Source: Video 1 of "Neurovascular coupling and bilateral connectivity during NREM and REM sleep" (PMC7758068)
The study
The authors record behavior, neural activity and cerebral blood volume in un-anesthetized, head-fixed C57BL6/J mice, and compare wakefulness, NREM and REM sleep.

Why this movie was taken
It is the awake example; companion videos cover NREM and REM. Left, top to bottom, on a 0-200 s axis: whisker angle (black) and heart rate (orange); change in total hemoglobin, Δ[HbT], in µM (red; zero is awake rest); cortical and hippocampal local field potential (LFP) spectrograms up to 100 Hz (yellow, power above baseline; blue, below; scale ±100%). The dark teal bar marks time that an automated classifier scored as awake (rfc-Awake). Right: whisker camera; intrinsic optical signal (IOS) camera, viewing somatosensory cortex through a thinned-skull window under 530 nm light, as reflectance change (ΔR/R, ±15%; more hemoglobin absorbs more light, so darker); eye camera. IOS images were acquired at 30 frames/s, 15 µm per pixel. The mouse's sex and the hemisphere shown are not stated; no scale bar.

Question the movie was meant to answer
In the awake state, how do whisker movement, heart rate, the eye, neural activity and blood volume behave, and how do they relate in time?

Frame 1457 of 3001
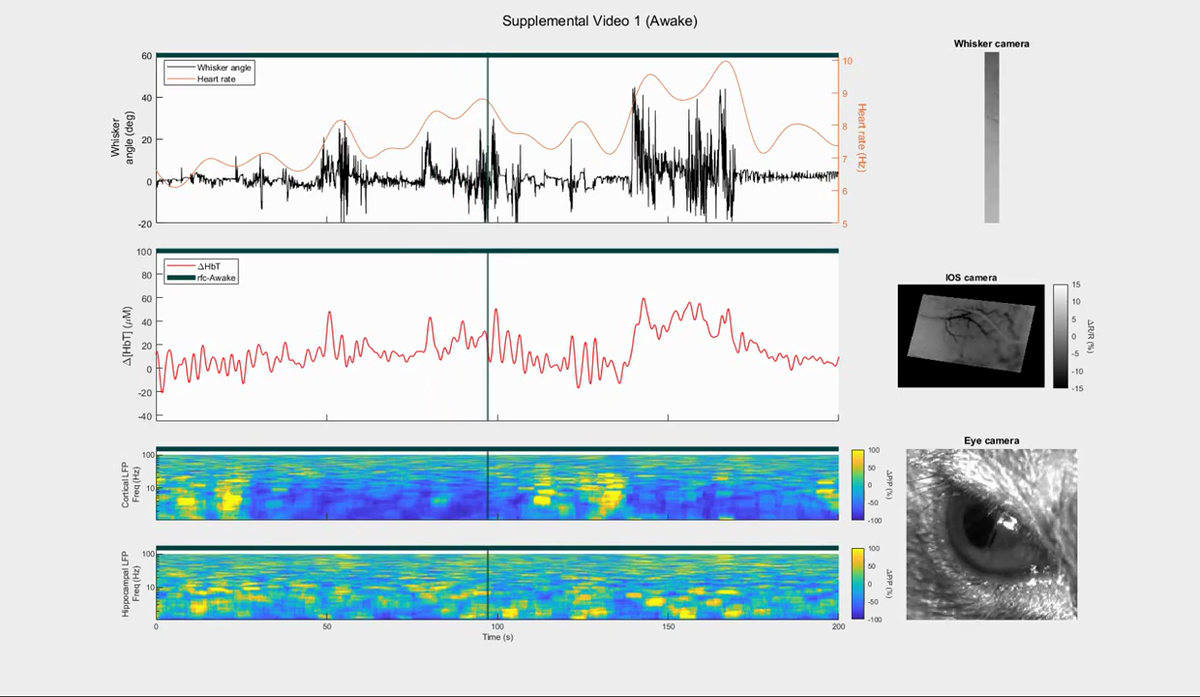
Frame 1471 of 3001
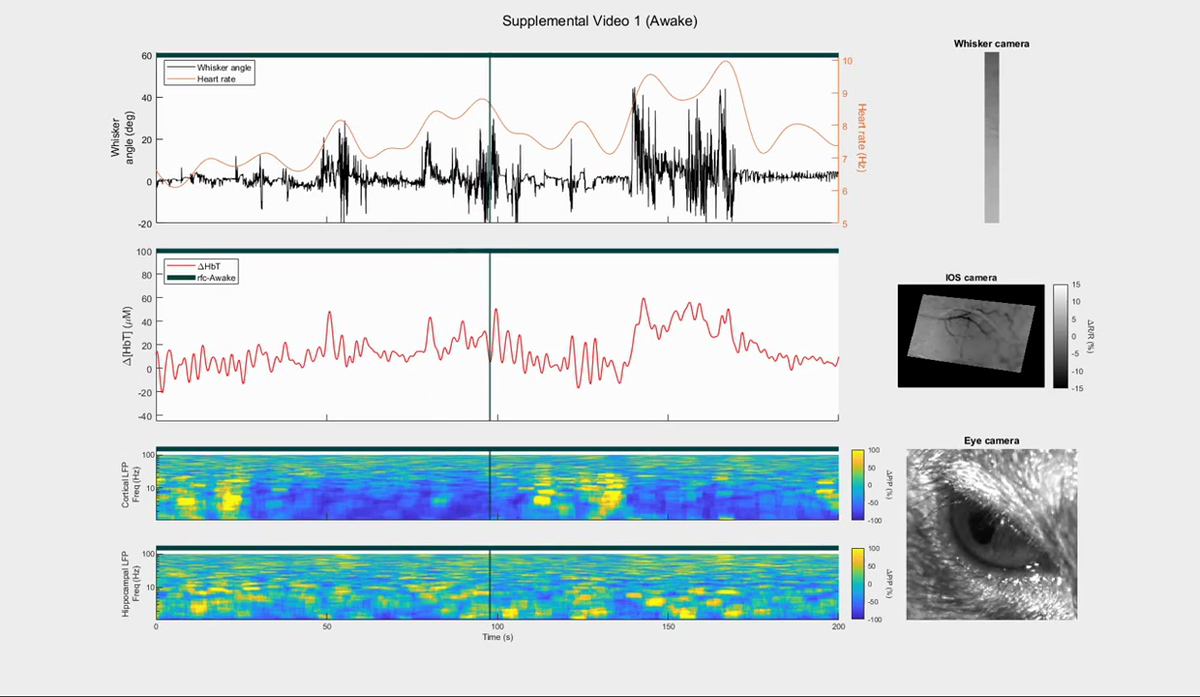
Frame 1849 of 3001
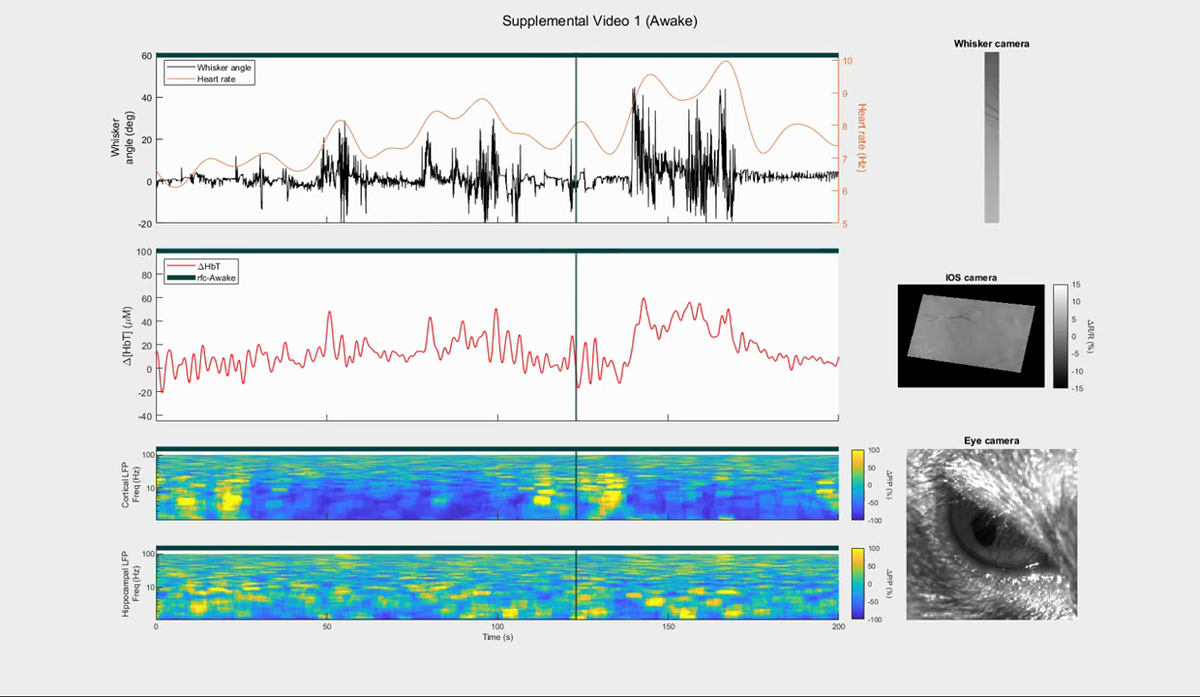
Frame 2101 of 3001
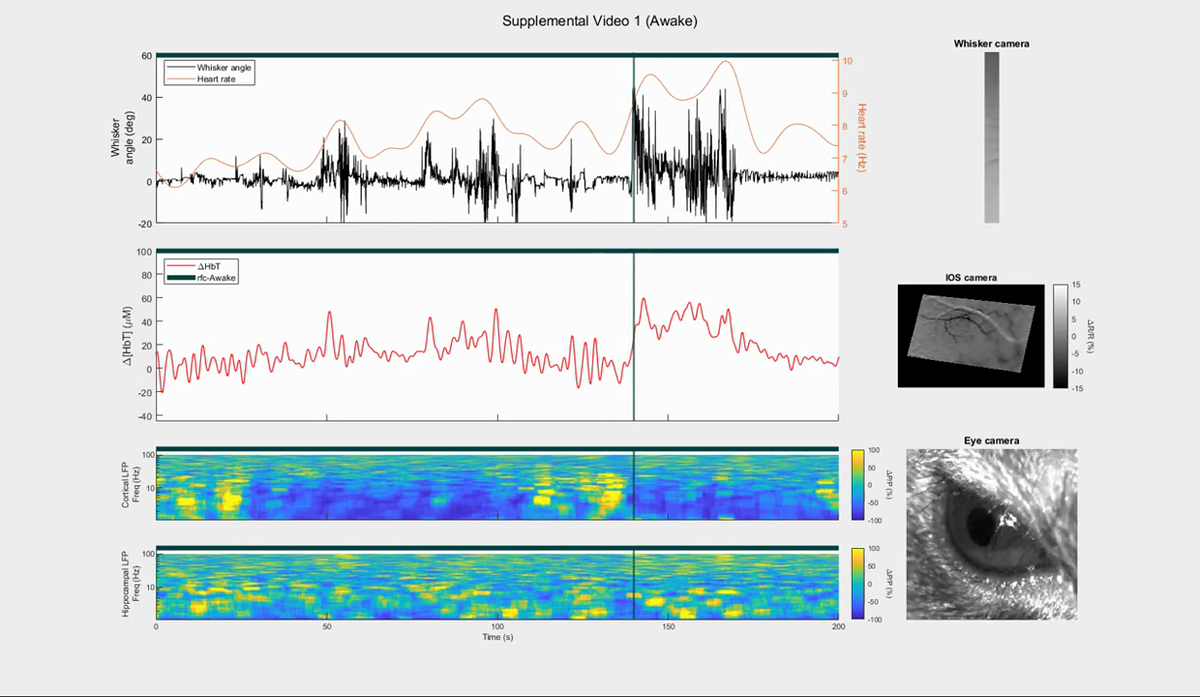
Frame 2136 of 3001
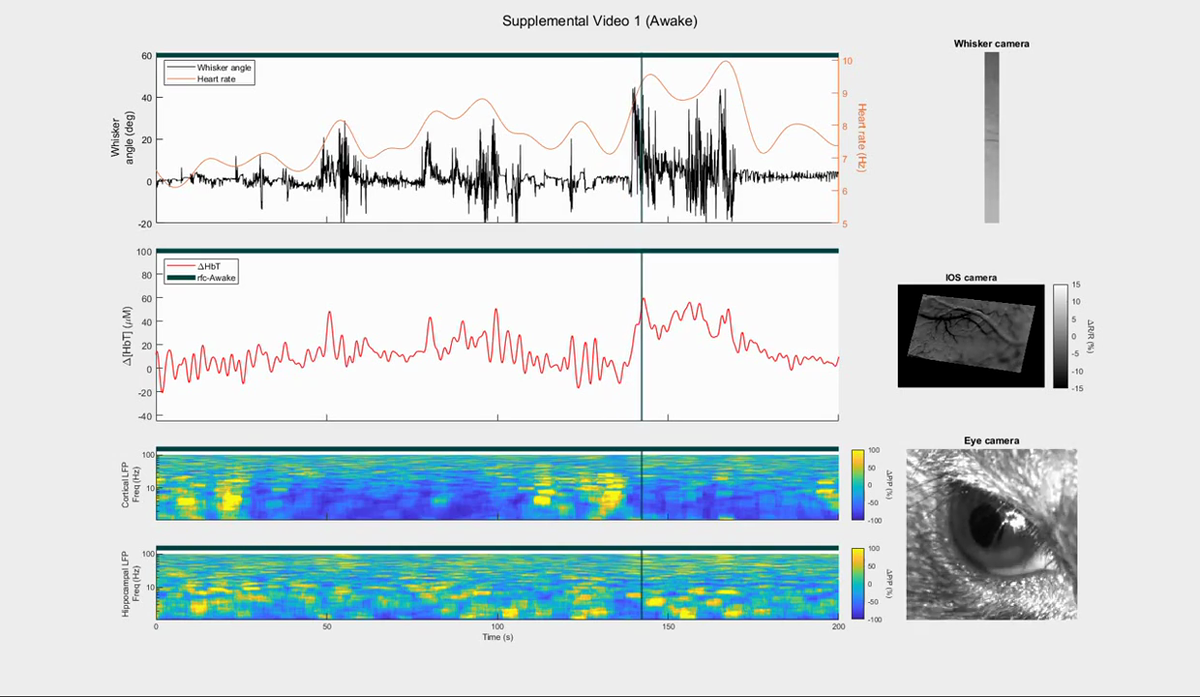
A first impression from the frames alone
Neighbouring cortical territories fill and empty at different times, with no fixed leader, and briefly in opposite directions. Seen: at about 97-98 s and 168-171 s the vein-side cortex keeps its blood longer. At 143-145 s it empties first. At 160-161.5 s it darkens while the traced cortex loses blood. Within each part, arterioles and the tissue between them change together. Inference: a uniform pressure squeeze or a fixed travelling delay should not reverse its order, so arteriolar tone probably differs locally, perhaps because whisker and body areas receive different drive. A single-region Δ[HbT] trace would miss this.

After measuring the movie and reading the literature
Two neighbouring cortical patches fill with blood separately
In one mouse, the whisker patch of cortex and a patch about 2 mm nearer the midline mostly share the same blood-volume swings, but for a second or more at a time one fills while the other empties; the cause is untested.

The test that would settle the cause, neural and movement recording matched to the trunk-side cortex, cannot be run here, and everything comes from one animal's window. 'No fixed leader' also fails: whisker-side cortex leads by a small, steady 0.2 s in most windows.

What is seen is a real division. The converted images reproduce the printed trace (best pixel r 0.98). Trunk-side patches agree with each other at 0.97-0.98 but with traced cortex at 0.84, and the second principal component splits the window. In 16 of 248 brief windows, forming 12 events, one side gains blood while the other loses it; a fixed delay predicts 2.3 windows. The same measure between patches within a territory gives 0, 0, 0 and 2 windows. A free linear filter still cannot turn one side into the other (R2 0.60, against 0.96 within trunk side). Of four named events, 168-170 s and 160-161.5 s hold; the trunk side does empty first but at 140.8-143.2 s; at 97-98 s both fall together from different levels. Motion and clipping are too small to matter.

It repeats in NREM (20 of 287) and REM (9 of 149), with within-territory controls at 0-2 windows. So waking behaviour is not required. Arteriole contrast follows its own territory in the awake movie but not cleanly for the trunk side in sleep.

Local vascular control therefore fits better than a pressure squeeze. Why the sides differ is untested. When awake, the trunk-side excess rises with whisker retraction rather than protraction, in 8 of 10 bouts; yet only 6 of 13 fast rises accompany such a retraction, the last minute alone is not significant, and REM shows no link. Matching windows in the paper put the trunk side medial, so limb or trunk cortex is plausible, not shown. Vasomotion independent of neurons remains open.

The paper already maps the static difference: Figure 1-figure supplement 1B shows weaker coupling of trunk-side reflectance to whisker-cortex gamma power, hence its 1-mm region. Its awake and sleep examples plot one region per hemisphere. PMC6893036 establishes region-specific and even opposite blood changes during locomotion under local control; PMC10592480 describes changing regional correlations. What remains is a single-window, event-by-event example across three states: a useful warning about single-region traces, but an ordinary case of a known principle.

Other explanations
1. One shared signal (pressure, heart rate) with fixed gain and delay: explains R2 0.73 of B, but not the residual shared by B, C, D or the 16 against 2.3 opposite windows; <5% as whole account. Heart rate against residual r 0.29.
2. Illumination, skull thickness or shadow: static unevenness cancels in ΔR/R, gain cannot reverse sign, arteriole contrast follows territory when awake. Weakened because that contrast result is not clean in sleep; <5%.
3. Motion: 0.1 px or less at 4 of 4 events; <3%. 4. Saturation: few frames; <2%.
5. Slower venous drainage or response shape: vein lag is visible and may prolong filling at 168-171 s, but B is off the vein and a free linear filter from A still fails; 10% as main cause.
6. Regional vasomotion or branch supply independent of neurons: fits the NREM persistence; not excluded, about 25%.

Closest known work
Nearest opened: PMC6893036 (passages). In awake mice locomotion raises blood volume and flow in forelimb/hindlimb cortex but not frontal cortex, where volume is unchanged or lower, with the conclusion of local control; its figure also shows vibrissa cortex and V1. Same: region-specific, even opposite, optically measured changes. Differs: locomotion averages over farther regions. Left as new: only single-event divergence between neighbouring patches in one window, in awake, NREM and REM.
PMC8802326 (opened, passages): review reusing that figure; whisking, body motion and fidgets drive spontaneous blood-volume change.
PMC10592480 (opened, abstract and introduction passages): changing inter-regional neural and hemodynamic correlations with arousal in awake mice. Same: regions decouple over time. Differs: cortex-wide, windowed correlation.
PMC11931294, PMC9010417 (search results only): locomotion effects on artery, vein and evoked responses in whisker cortex.

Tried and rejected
Whole-movie phase correlation failed on low-contrast frames (false shifts to 33 px); motion was measured only between event frames. First heart-rate extraction failed, redone. Total whisk (r 0.30, p 0.17), eye-camera motion (r -0.14, p 0.78) and heart rate (first, faulty, trace) did not explain the awake residual; eye-camera motion did weakly in NREM (r 0.19, 0 of 500 shifts) but not REM (p 0.12). Retraction split was chosen after seeing traces; bout counts depend on threshold (8 of 11, 8 of 10, 7 of 8, 5 of 5 at 8, 10, 12, 15 degrees), and pre-bout baselines may overlap earlier bouts. Retraction is clipped at the -20 degree axis limit. First IOS crop cut off the panel top and was discarded.

